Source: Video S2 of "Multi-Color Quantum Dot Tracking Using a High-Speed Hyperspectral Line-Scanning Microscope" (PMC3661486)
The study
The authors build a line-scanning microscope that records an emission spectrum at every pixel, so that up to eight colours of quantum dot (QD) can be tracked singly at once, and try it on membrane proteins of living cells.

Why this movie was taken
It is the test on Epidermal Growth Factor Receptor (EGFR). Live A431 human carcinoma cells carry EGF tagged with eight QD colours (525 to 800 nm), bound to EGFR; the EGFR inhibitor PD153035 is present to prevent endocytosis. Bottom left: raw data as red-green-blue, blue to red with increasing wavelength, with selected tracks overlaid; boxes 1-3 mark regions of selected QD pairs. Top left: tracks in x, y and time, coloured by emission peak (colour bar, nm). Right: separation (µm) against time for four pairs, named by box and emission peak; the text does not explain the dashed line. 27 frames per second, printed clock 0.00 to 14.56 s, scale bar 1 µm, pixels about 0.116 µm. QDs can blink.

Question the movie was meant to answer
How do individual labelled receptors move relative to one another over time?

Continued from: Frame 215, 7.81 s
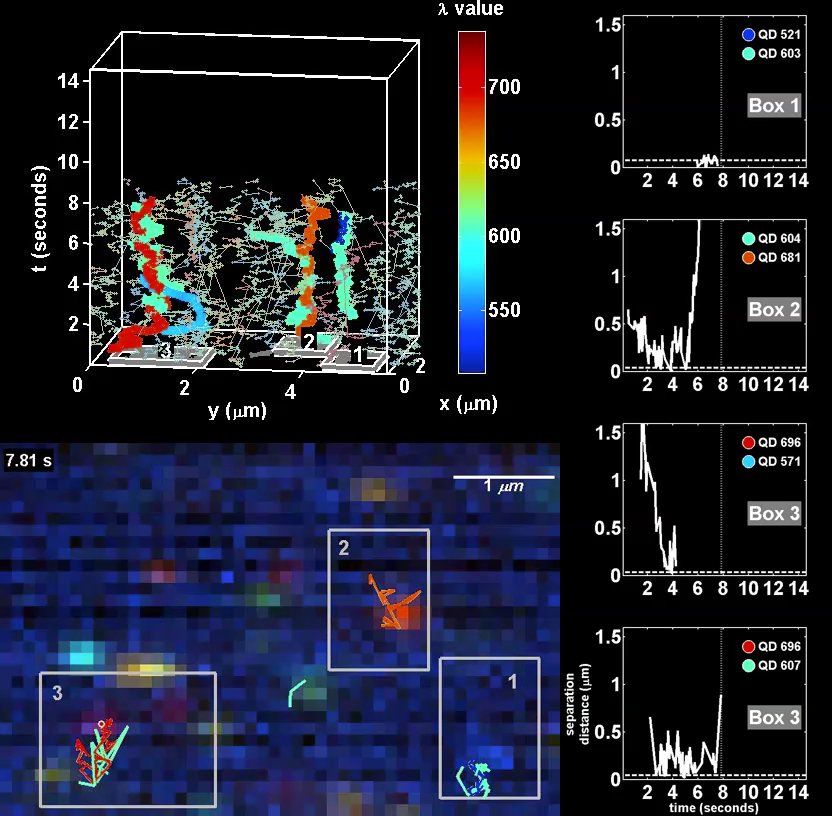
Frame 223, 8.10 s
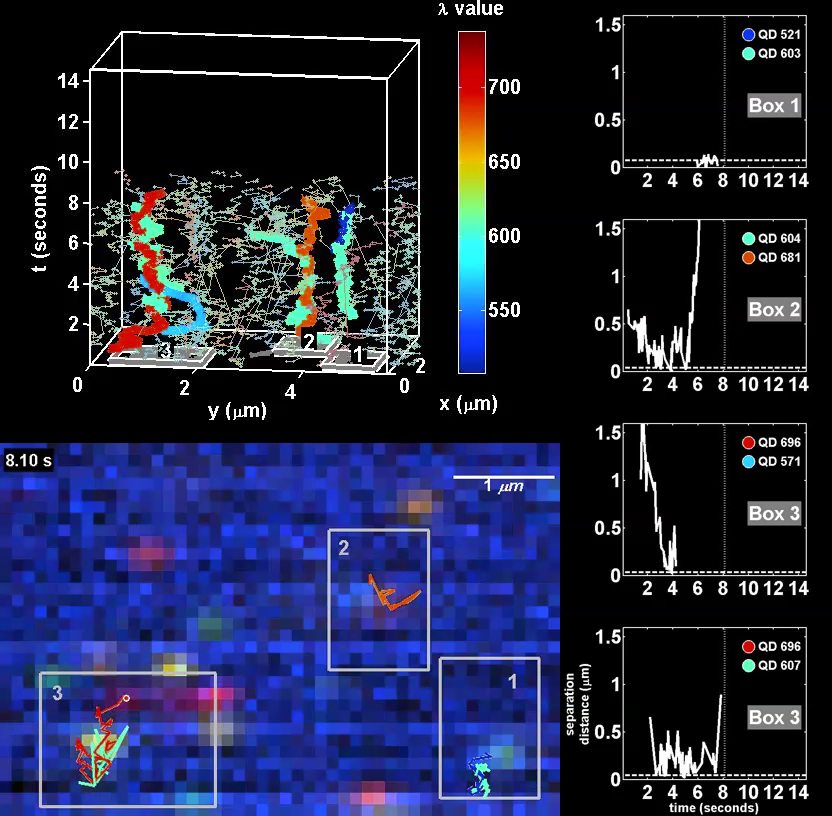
QD 696's receptor is moving out of the membrane domain it shared with QD 607 in box 3, which supports the leaky boundary proposed at 7.81 s. It hardly shifts at first, then travels about 0.3–0.4 µm to end beyond the area its recent track had covered. A pause followed by escape fits a hop through a gap in the actin mesh, but an ordinary run of diffusive steps could look the same. QD 607's separation trace does not advance, so whether it follows is unknown.

In box 1, QD 521 is localized again from about 7.9 s, its short track lying within roughly 0.2–0.3 µm of QD 603's last positions. With no new separation plotted, this shows that QD 521 stayed nearby, not that the pair is still bound.

QD 681 remains untracked in box 2. A long-wavelength dot fades and reappears some 0.4 µm away, within the old territory, but whether it is one receptor or two is unclear.

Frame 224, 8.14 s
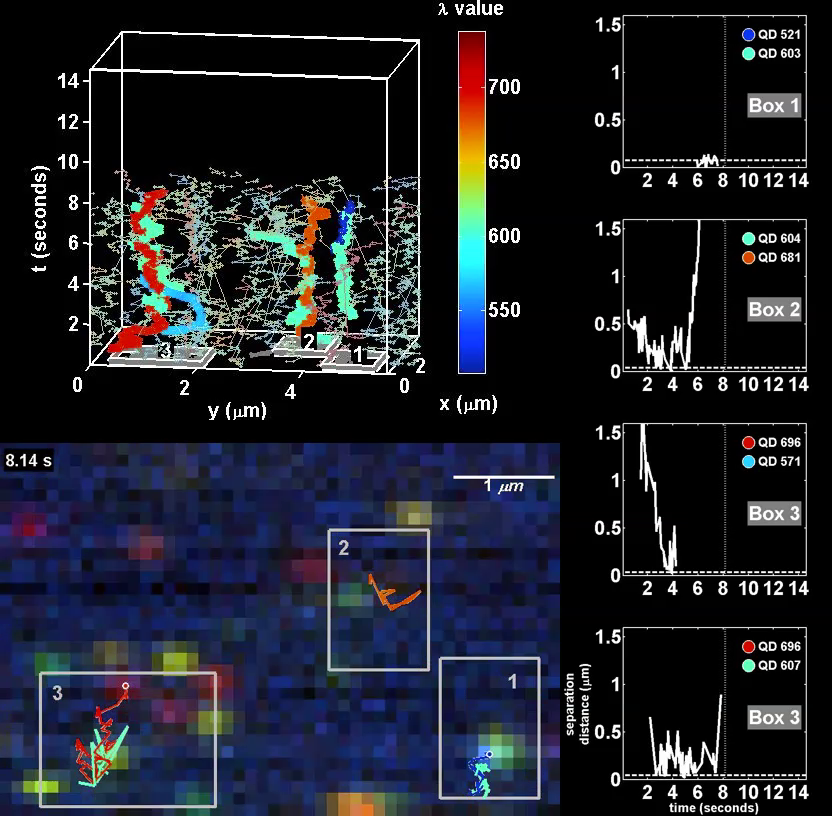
QD 696's receptor takes one more short step away from the domain it shared with QD 607, about 0.12 µm in the roughly 40 ms since the last note. That is an ordinary diffusive step for a membrane receptor, partly blurred by localization error. It has not been pulled straight back, which mildly favours a leaky boundary, but one step cannot separate a hop through the actin mesh from free wandering.

In box 1, QD 521 is localized again within about 0.1 µm of its last position, so its latest gap was probably a blink. No new separation from QD 603 is plotted, leaving the dimer reading unchanged.

The long-wavelength dot in QD 681's old territory is no longer evident, while another lies roughly 0.8 µm away at the edge of box 2. Such a jump would be very large for one receptor in 40 ms, so two receptors with blinking dots are likelier. The dimmer background makes some dots stand out without implying new arrivals.

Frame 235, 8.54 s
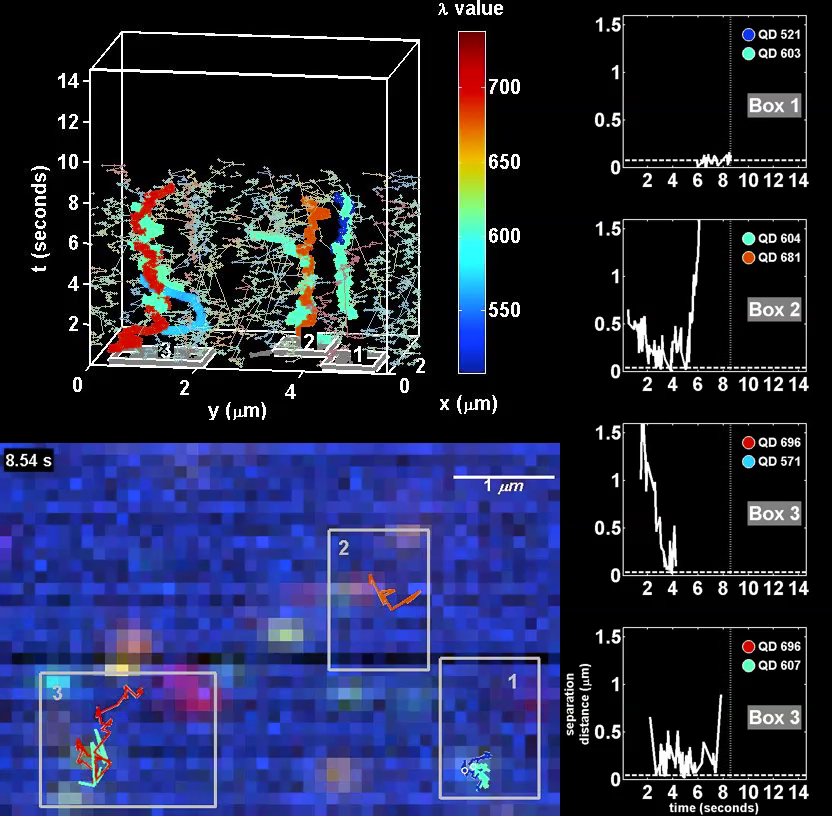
The box 1 receptors are together again, which strengthens the case that they are physically coupled. The QD 521 to QD 603 separation, unmeasured since about 7.5 s, is plotted again from 8.25 to about 8.5 s and stays within roughly 0.15 µm, despite the intervening blinks. QD 521's receptor turns back, ending about 0.3 µm from its 8.14 s position. QD 603 was not localized during the outward move, although an untracked neighbouring dot lay beside QD 521 then and was probably QD 603, so a shared reversal is likely rather than measured. A ligand-bound dimer would move this way. However, the separation edges up at the end, and both tracks fit in a patch a few tenths of a micrometre wide, so tight co-confinement remains possible.

In box 3, QD 696's receptor moves a further 0.15 µm or so by 8.32 s, then is lost, probably to blinking. It had not returned to its former domain, mildly supporting a leaky boundary.

QD 681's receptor remains untracked. A long-wavelength dot brightens briefly near its old territory at 8.21 s, but its identity is unknown.

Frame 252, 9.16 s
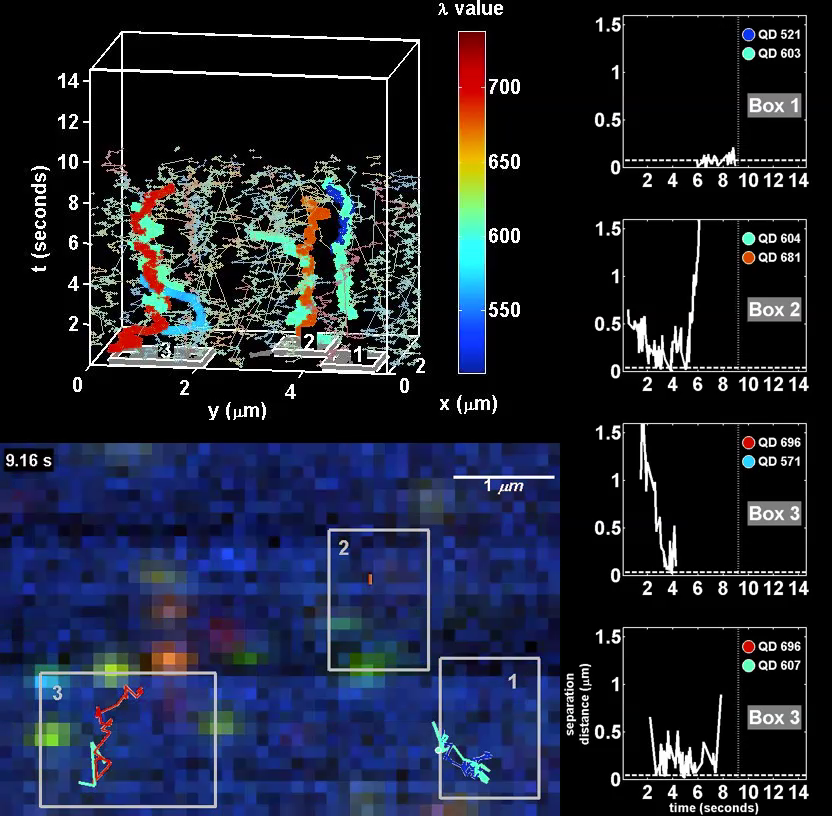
The box 1 receptors have left their small patch together, which argues strongly that they are physically coupled and weakens the tight, fixed co-confinement left open at 8.54 s. Between about 8.65 and 8.9 s, QD 603's receptor travels roughly 0.6 µm to the edge of the box, and QD 521 is localized along much of that route. QD 521 sets out first; QD 603 catches up and passes it. Their separation widens to about 0.2 µm near 8.8 s, then closes again to below 0.1 µm near 8.9 s. Two independent receptors would be unlikely to make the same excursion and re-close. The brief widening could be localization error during fast movement, or a short dissociation and rebinding. In other work EGFR mobility falls on dimerization even with the kinase inhibited (PMC4375452), so this quick run is a caution, but one excursion cannot give a diffusion rate. A membrane patch drifting with both receptors in it remains possible.

QD 521 is then lost, probably through blinking, while QD 603's receptor stays near the edge of the box and is still localized at 9.16 s. QD 681, QD 696 and QD 607 gain no new positions.

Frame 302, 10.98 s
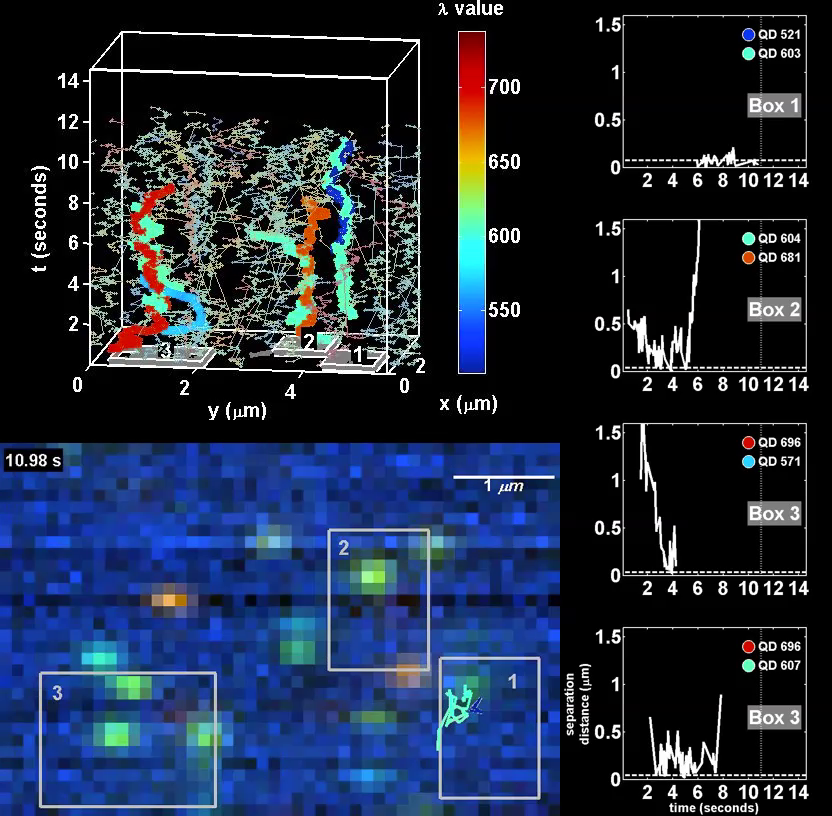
The receptors carrying QD 521 and QD 603 in box 1 are found together again, further evidence that they form a lasting pair. QD 603's receptor wanders several tenths of a micrometre from the pair's last shared position while QD 521 remains untracked. When QD 521 is localized again, by 10.36 s, it is beside QD 603 at the new site. The plotted separation stays below about 0.1 µm until about 10.7 s, although the mapped positions open to roughly 0.2 µm at moments, so tight contact throughout is not shown.

Independent receptors would probably have drifted apart during that gap of nearly 1.5 s, so QD 521 most likely moved with its partner while its dot was dark. Close association now spans about 5 s. One study of inhibitor-treated cells puts the mean EGFR dimer lifetime near one second (PMC4375452), so an unbroken dimer would be unusually long-lived, and separation with rebinding could hide in the gaps. A shared mobile membrane domain, or a common endocytic vesicle, would also move both receptors; PD153035 makes the vesicle less likely.

QD 681, QD 696 and QD 607 yield no new separations, so those relationships remain unresolved.

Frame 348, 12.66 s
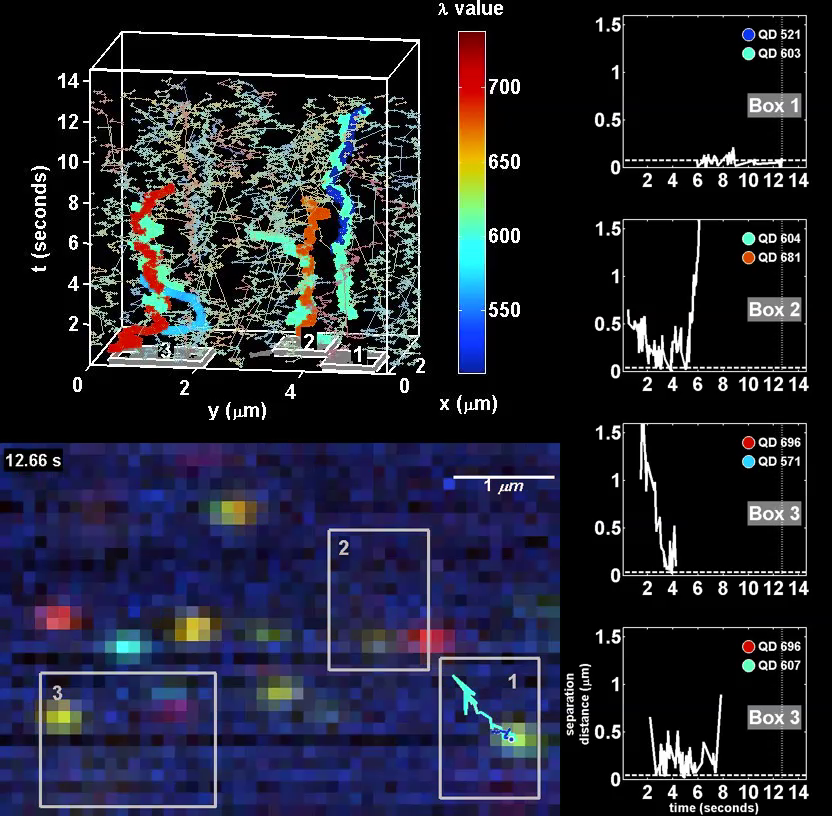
The receptors carrying QD 521 and QD 603 in box 1 are at yet another site and still together, which further strengthens the case for a lasting dimer. QD 603's receptor lingers near its earlier position until about 12.05 s, apart from a single localization some 0.3 µm away at 11.9 s that reverses in the next frame and may be a tracking error. It then crosses roughly 0.55 µm of membrane toward the opposite side of the box by 12.66 s. QD 521 is unlocalized for most of that journey, but when tracked again from 12.41 s it lies beside QD 603, and their plotted separation is still below 0.1 µm.

This is the second reunion after a dark gap and a change of place, so close association now spans about 6.5 s. The gap itself, about 1.7 s, was not measured, so separation and rebinding on the way cannot be excluded. The fairly straight run could be a chance series of diffusive steps; a shared mobile domain or vesicle would also carry both receptors.

The pairs in boxes 2 and 3 gain no new separations.

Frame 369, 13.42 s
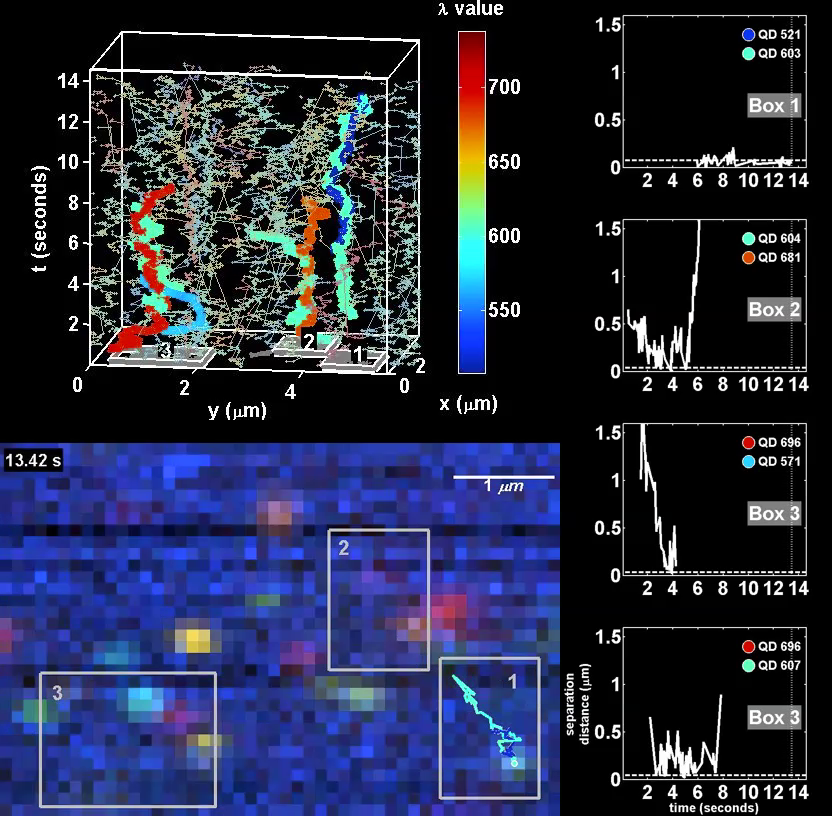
The receptors carrying QD 521 and QD 603 in box 1 keep moving as a unit, this time with both dots localized together in several short runs up to 13.36 s rather than meeting again after a long dark gap. After their run across the box, they turn back and forth within about 0.3 µm, then step on to finish roughly 0.25 µm from their 12.66 s position. Their separation stays at or below about 0.1 µm whenever both are measured, so close association now spans some 7.5 s. Shared reversals again favour a ligand-bound dimer that holds without kinase activity, although a common mobile domain would move them the same way. The turns also argue against sustained directed transport, making the earlier straight run more likely a chance sequence of diffusive steps or a hop between membrane compartments.

An unselected shorter-wavelength receptor appears to diffuse about half a micrometre into box 3, so that area is probably open to passing receptors. The selected pairs in boxes 2 and 3 gain no new separations.

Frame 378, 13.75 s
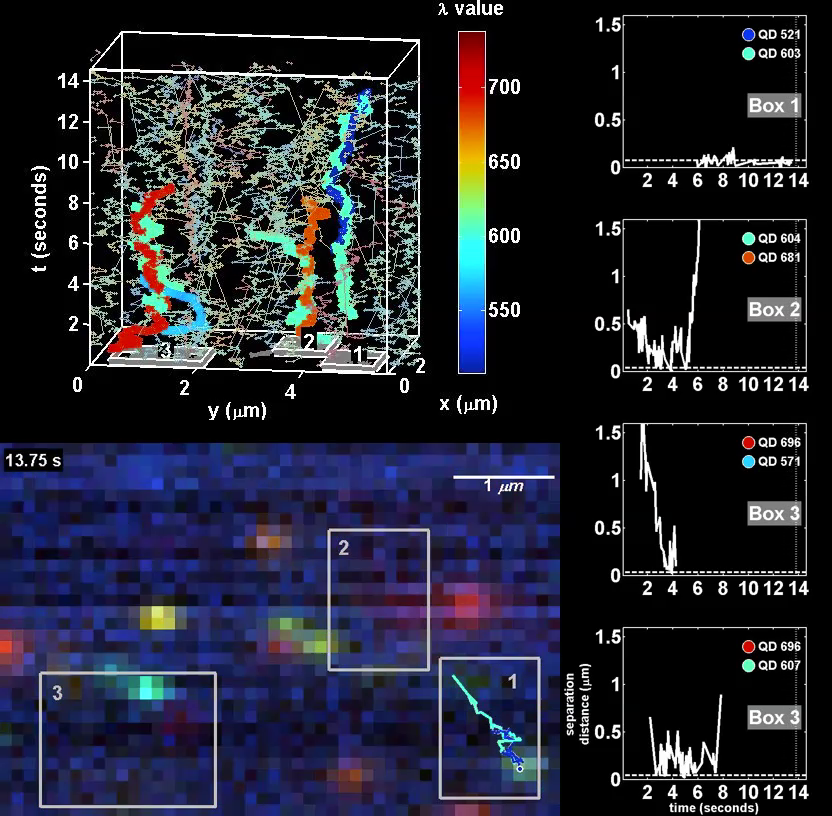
QD 521's receptor in box 1 barely travels over this third of a second, and QD 603 is hardly localized, so the interval does not test the dimer. QD 521's latest mapped position lies only about 0.1 µm from where QD 603 was at 13.42 s, so the two are probably still close, but no separation has been measured since 13.36 s. A slow spell after the earlier fast run fits diffusion in a patchy membrane, where crowding and the actin mesh hinder a receptor unevenly, although chance small steps would look the same.

Unselected receptors show that this unevenness is not peculiar to the pair. One near box 3 lingers until about 13.57 s, shifts roughly 0.3 µm by 13.64 s, then lingers again, as a hop between compartments or a few large random steps could produce. Another, just inside box 3, stays within about 0.2 µm, so that area may be open to receptors yet still slow them.

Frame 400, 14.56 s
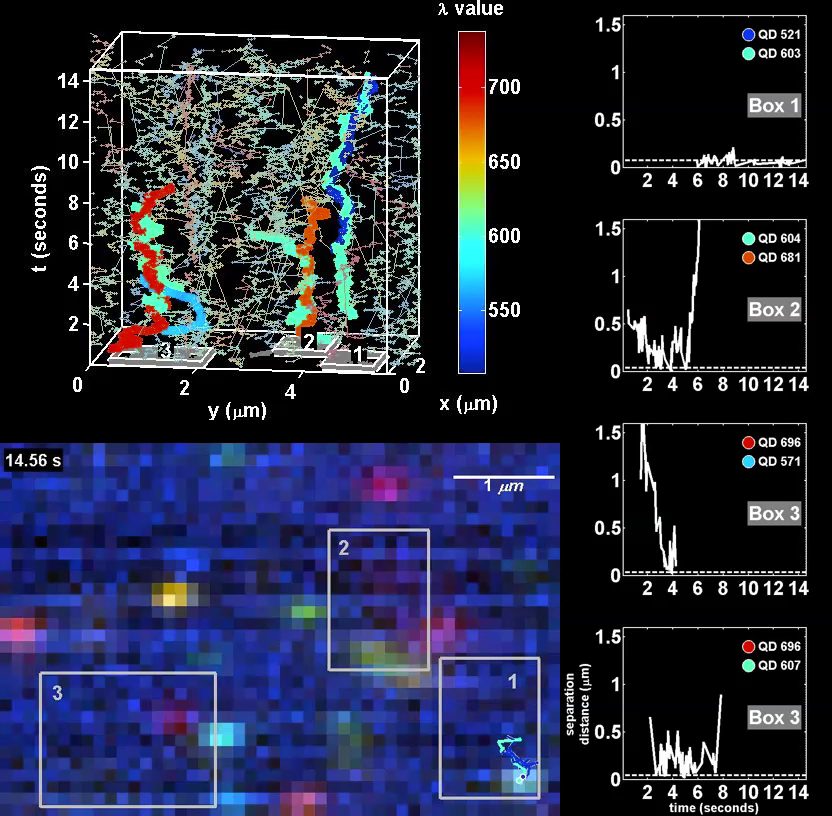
The receptors carrying QD 521 and QD 603 in box 1 end the recording close together, so the dimer reading holds and their dissociation is never seen. For most of the interval only QD 521 is localized, moving back and forth within about 0.3 µm. QD 603 is localized again just before the end, and at 14.56 s, their first joint measurement since 13.36 s, the two lie less than 0.1 µm apart. Close association now spans roughly 8.5 s, but it is sampled in bursts with three gaps of more than a second, so brief separations could have been missed. It may also have begun earlier, because it was already present when QD 521 was first tracked. EGF-driven contact that does not need kinase activity would explain this well; a shared mobile domain remains possible, since localization cannot prove contact.

The shorter-wavelength receptor that seemed slowed in box 3 probably leaves, ending nearly 0.9 µm away just outside the box, so that slowing was transient. Most of the shift comes between about 13.9 and 14.15 s, though a blink-related identity switch is possible. A long-wavelength neighbour stays within about 0.2 µm.

Overall, the selected receptors in boxes 2 and 3 met briefly and moved apart, though QD 571 and QD 696 were close again when last measured, whereas the box 1 pair was together whenever it could be checked.

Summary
EGFR diffuses laterally in the plasma membrane, hindered by crowding and, probably, the actin cortex. Receptors meet by chance, and bound EGF exposes the dimerization arm that can hold two together. With PD153035 blocking the kinase, contact should remain possible while signalling and uptake are suppressed. Each dot reports one EGF, presumably on a receptor.

In box 2, QD 604 and QD 681 approached to about 0.1 µm or less several times between 2 and 3.9 s, met again some 0.6 µm away by 4.92 s, then separated beyond 1.5 µm by about 6.1 s. In box 3, QD 571 crossed nearly 1 µm to meet QD 696 just before 4 s, opened to 0.5 µm and was about 0.1 µm away when last measured near 4.2 s. QD 607 and QD 696 met repeatedly from about 2.6 s, last near 7.35 s, but were nearly 0.9 µm apart by 7.77 s. In box 1, QD 521 lay beside QD 603 whenever both were localized from 5.9 s to 14.56 s, widening briefly to 0.2 µm near 8.8 s, while the pair changed place several times.

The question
Partly answered. Labelled receptors moved relative to one another in two ways. Some met transiently and parted: QD 604 and QD 681 by 6.1 s, QD 607 and QD 696 by 7.77 s. QD 571 and QD 696 also opened to 0.5 µm, but their final parting was not recorded. One pair co-moved: QD 521 and QD 603, over about 8.5 s, with a shared excursion at 8.65–8.9 s and reunions at new sites at 10.36 and 12.41 s. The others' independent movement makes drift of the whole cell an unlikely cause.

Box 1's continuity is inferred: gaps of 1.2–1.7 s at 8.9–10.36, 10.73–12.41 and 13.36–14.56 s hold no joint measurement, and the plotted line merely connects across them. Mapped positions and plotted separations also differ at times by about 0.1–0.2 µm. Localization cannot prove nanometre contact, and unlabelled receptors are invisible. Four selected pairs in one cell give no rates or frequencies, so a dimer is probable in box 1, not proven.

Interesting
1. The box 1 association spanned 8.5 s with the kinase inhibited, whereas mean EGFR dimer lifetime in inhibitor-treated cells was about 1 s elsewhere (PMC4375452). The pair also covered about 0.6 µm in under 0.3 s near 8.65–8.9 s, although dimers were slowed in that study. Repeated rebinding, or a mobile shared domain, could explain both. Confidence: moderate for coupling, low for mobility. Test: compare many pairs with and without PD153035, and with a dimerization-arm mutant, measuring lifetimes and diffusion.

2. QD 604 and QD 681 met again about 0.6 µm from their first patch (by 4.92 s), then parted. Shared gaps in the actin mesh could guide receptors into repeated encounters. Confidence: low, since chance could do this. Test: compare re-encounter rates with simulated diffusion, and after latrunculin, with actin imaged.

3. QD 571 and QD 607 both came close to QD 696 around 4 s, and QD 696 left the shared area around 8 s. This could be a leaky membrane domain that gathers receptors. Confidence: low to moderate. Test: map dwell times from all tracks, image clathrin or actin simultaneously, and deplete cholesterol.

